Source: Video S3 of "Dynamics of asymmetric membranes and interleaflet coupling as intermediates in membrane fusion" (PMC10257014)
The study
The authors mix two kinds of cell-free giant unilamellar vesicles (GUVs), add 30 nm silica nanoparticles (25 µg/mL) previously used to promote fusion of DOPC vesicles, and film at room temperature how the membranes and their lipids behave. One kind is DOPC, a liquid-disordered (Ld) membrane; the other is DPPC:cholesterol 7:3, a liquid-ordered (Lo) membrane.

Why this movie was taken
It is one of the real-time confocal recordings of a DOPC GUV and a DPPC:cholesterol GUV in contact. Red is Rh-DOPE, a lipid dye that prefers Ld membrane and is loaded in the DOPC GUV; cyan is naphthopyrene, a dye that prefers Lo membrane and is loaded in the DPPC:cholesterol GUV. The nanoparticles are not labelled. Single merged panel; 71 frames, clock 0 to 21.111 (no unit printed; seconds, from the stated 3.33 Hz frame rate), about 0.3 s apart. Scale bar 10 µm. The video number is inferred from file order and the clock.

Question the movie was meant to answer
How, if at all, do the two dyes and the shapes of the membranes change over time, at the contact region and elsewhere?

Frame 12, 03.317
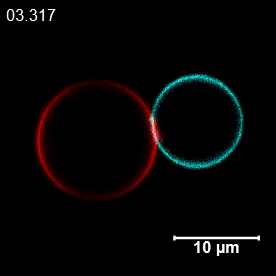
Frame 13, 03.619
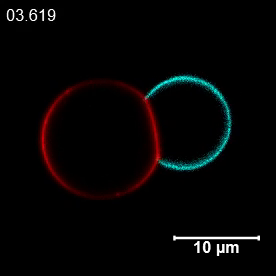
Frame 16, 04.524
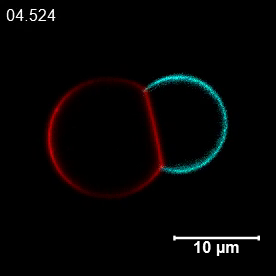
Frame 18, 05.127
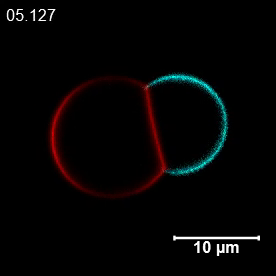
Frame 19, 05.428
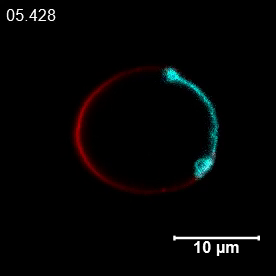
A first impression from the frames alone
The septum behaves like the uninterrupted DOPC wall, as if the Lo vesicle opened onto an intact DOPC vesicle. Seen: within one frame interval naphthopyrene is gone from the contact. The septum carries Rh-DOPE at about the level of the DOPC wall, and in frame 13 it bows toward the Lo lumen almost as a continuation of the DOPC outline. Known: a classical hemifusion diaphragm keeps one inner leaflet from each vesicle, so both dyes should be present at about half their wall levels. Inference: either the Lo bilayer opened at the contact and its rim sealed onto a nearly complete DOPC bilayer, or Lo lipid remains as a leaflet opposite DOPC and excludes naphthopyrene. The second option matters because loss of the dye need not mean loss of the lipid. Either would be a fusion intermediate shaped by the Ld/Lo mismatch.

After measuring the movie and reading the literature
Shared wall keeps most, not all, DOPC dye
In one filmed pair of vesicles, the wall between a fluid and an ordered vesicle abruptly loses the ordered-membrane dye but keeps most of the fluid-membrane dye, falling from 90-99% to 76-80% of the free wall in 1.5 seconds, which is more than a textbook half-and-half wall and less than an untouched fluid wall.

This is one event in 1 of 4 movies seen; the test that would settle it, a labelled DPPC in the septum, cannot be run here.

A fluid (DOPC) and an ordered (DPPC:cholesterol) vesicle touch without moving for 12 frames. Within 0.30 s they snap into a pair sharing a wall about 6.4 um across, which widens to about 9.4 um by frame 18; at frame 19 they fuse.

The main sighting is real. The ordered-membrane dye disappears from the shared wall in one frame, from about 1.3 times the ordered wall to 0.02, no more than on the DOPC wall. The wall bows slightly toward the ordered lumen, then flattens.

The comparison with uninterrupted DOPC needs narrowing. At matched orientation the septum carries 0.90-0.99 of the wall's Rh-DOPE in frame 13, depending on the measure, and 0.76-0.80 in frame 18, while the wall stays constant. Near-wall brightness therefore holds only at first, and the contact was already 1.5 times too red beforehand.

Geometry does not choose between the readings at first. DOPC cap plus septum keeps its area within about 2%, and the ordered cap loses about 32 um2 as a 32 um2 septum appears; an opened ordered vesicle and a hemifusion diaphragm both predict this. Later the septum doubles while the ordered cap barely shrinks, which speaks against a diaphragm fed only by a fixed ordered leaflet. If the ordered bilayer had opened and been pushed aside, extra cyan should sit at the rim. I tested this: the rim is dimmer than plain wall, while the same measure detects the blobs of frame 19. A lump outside the plane remains possible, and the paper's second event does show one.

None of 3 other movies repeats the clean event. mmc2 shows a partial form, mmc3 a two-bilayer septum with both dyes, mmc5 the opposite exclusion.

The source paper already reports this event as Fig. 4, with Rh-DOPE near 70%, and a second as Fig. S5. It favours a hemifusion diaphragm whose ordered leaflet has become disordered, with some lipid transfer. My measurements favour that too (about 62%), though its Figs. 3 and S4 give Rh-DOPE near 0.4-0.45 where one leaflet is labelled, well below the values here. The ordered vesicle opened onto DOPC is not raised in the paper and drops to about 18%. Mechanism remains inferred. New here are the time course, the area budget and the rim test; the finding itself is in print.

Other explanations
1) The Lo bilayer opened at the contact and sealed its rim onto a nearly complete DOPC bilayer (reader's first option): about 18%, lowered after the rim test. For: frame 13 Rh-DOPE is 0.90-0.99; DOPC cap + septum is conserved (hemifusion predicts the same); the Lo cap lost about 32 um2 in the interval in which a 32 um2 septum appeared, then stayed nearly put; Fig. S5 has a bright cyan/white lump at the rim. Against: Rh-DOPE falls to 0.76-0.80; rim green is below plain-wall level, with no excess. A single lump outside this plane, or shed membrane, is not excluded. Unchanged volume does not count against it, since a sealed rim need not leak.
2) Classical diaphragm with one unchanged leaflet from each vesicle: about 3%. Both dyes should be near 0.5; Npy is about 0.02.
3) Two apposed bilayers with Npy quenched or bleached: about 4%. The doublet septum of mmc3 (1 movie) shows both dyes near full.
4) Dye-orientation artefact raising Rh-DOPE above half: about 5%. Matched tangents argue against it; a different dye tilt in a tense mixed leaflet is not excluded.
5) Other, including excess DOPC membrane already at the contact (1.5 x red) feeding the septum: about 8% as the main cause; likely contributes at frame 13.

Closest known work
PMC10257014 (source, opened) is the nearest: same movie, same Npy exclusion, above-half Rh-DOPE, same favoured explanation. Left as new: the decline from 0.90-0.99 to 0.76-0.80, the area budget, and the negative rim test, in one event.
PMC4455132 (passages opened): Lo domains are depleted from, and Ld migrates to, a hemifusing contact; supported phase-separated bilayers under load, much slower.
PMC5374201 (passages opened): two-dye intensity test of hemifused against docked GUVs; no phase mismatch and no wide diaphragm. It cites Nikolaus et al. 2010 on large protein-free diaphragms (not opened).
PMC11365115 (abstract only): theory of pores in hemifusion diaphragms.
A rupture-insertion pathway in influenza fusion is recalled from memory only; checks did not return it.

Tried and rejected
Whole-wall normalisation of Rh-DOPE: rejected, brightness varies about 5-fold with orientation. DOPC area conservation as a deciding test: rejected, both main readings predict it. Volume as a leak test: limited to gross loss, since 1% in radius is 3% in volume. Bleaching of Rh-DOPE as the cause of the septal decline: rejected, the wall stays at 837-851. Rim storage of displaced Lo membrane: tested, not found. Total green in the plane as a budget: it falls from about 197,000 to 181,000 (frame 13) and 154,000 (frame 18), but arc length and orientation change too, so it was not used. Rh-DOPE on the Lo wall as lipid mixing: no clear rise. All intensities come from a compressed merged video.

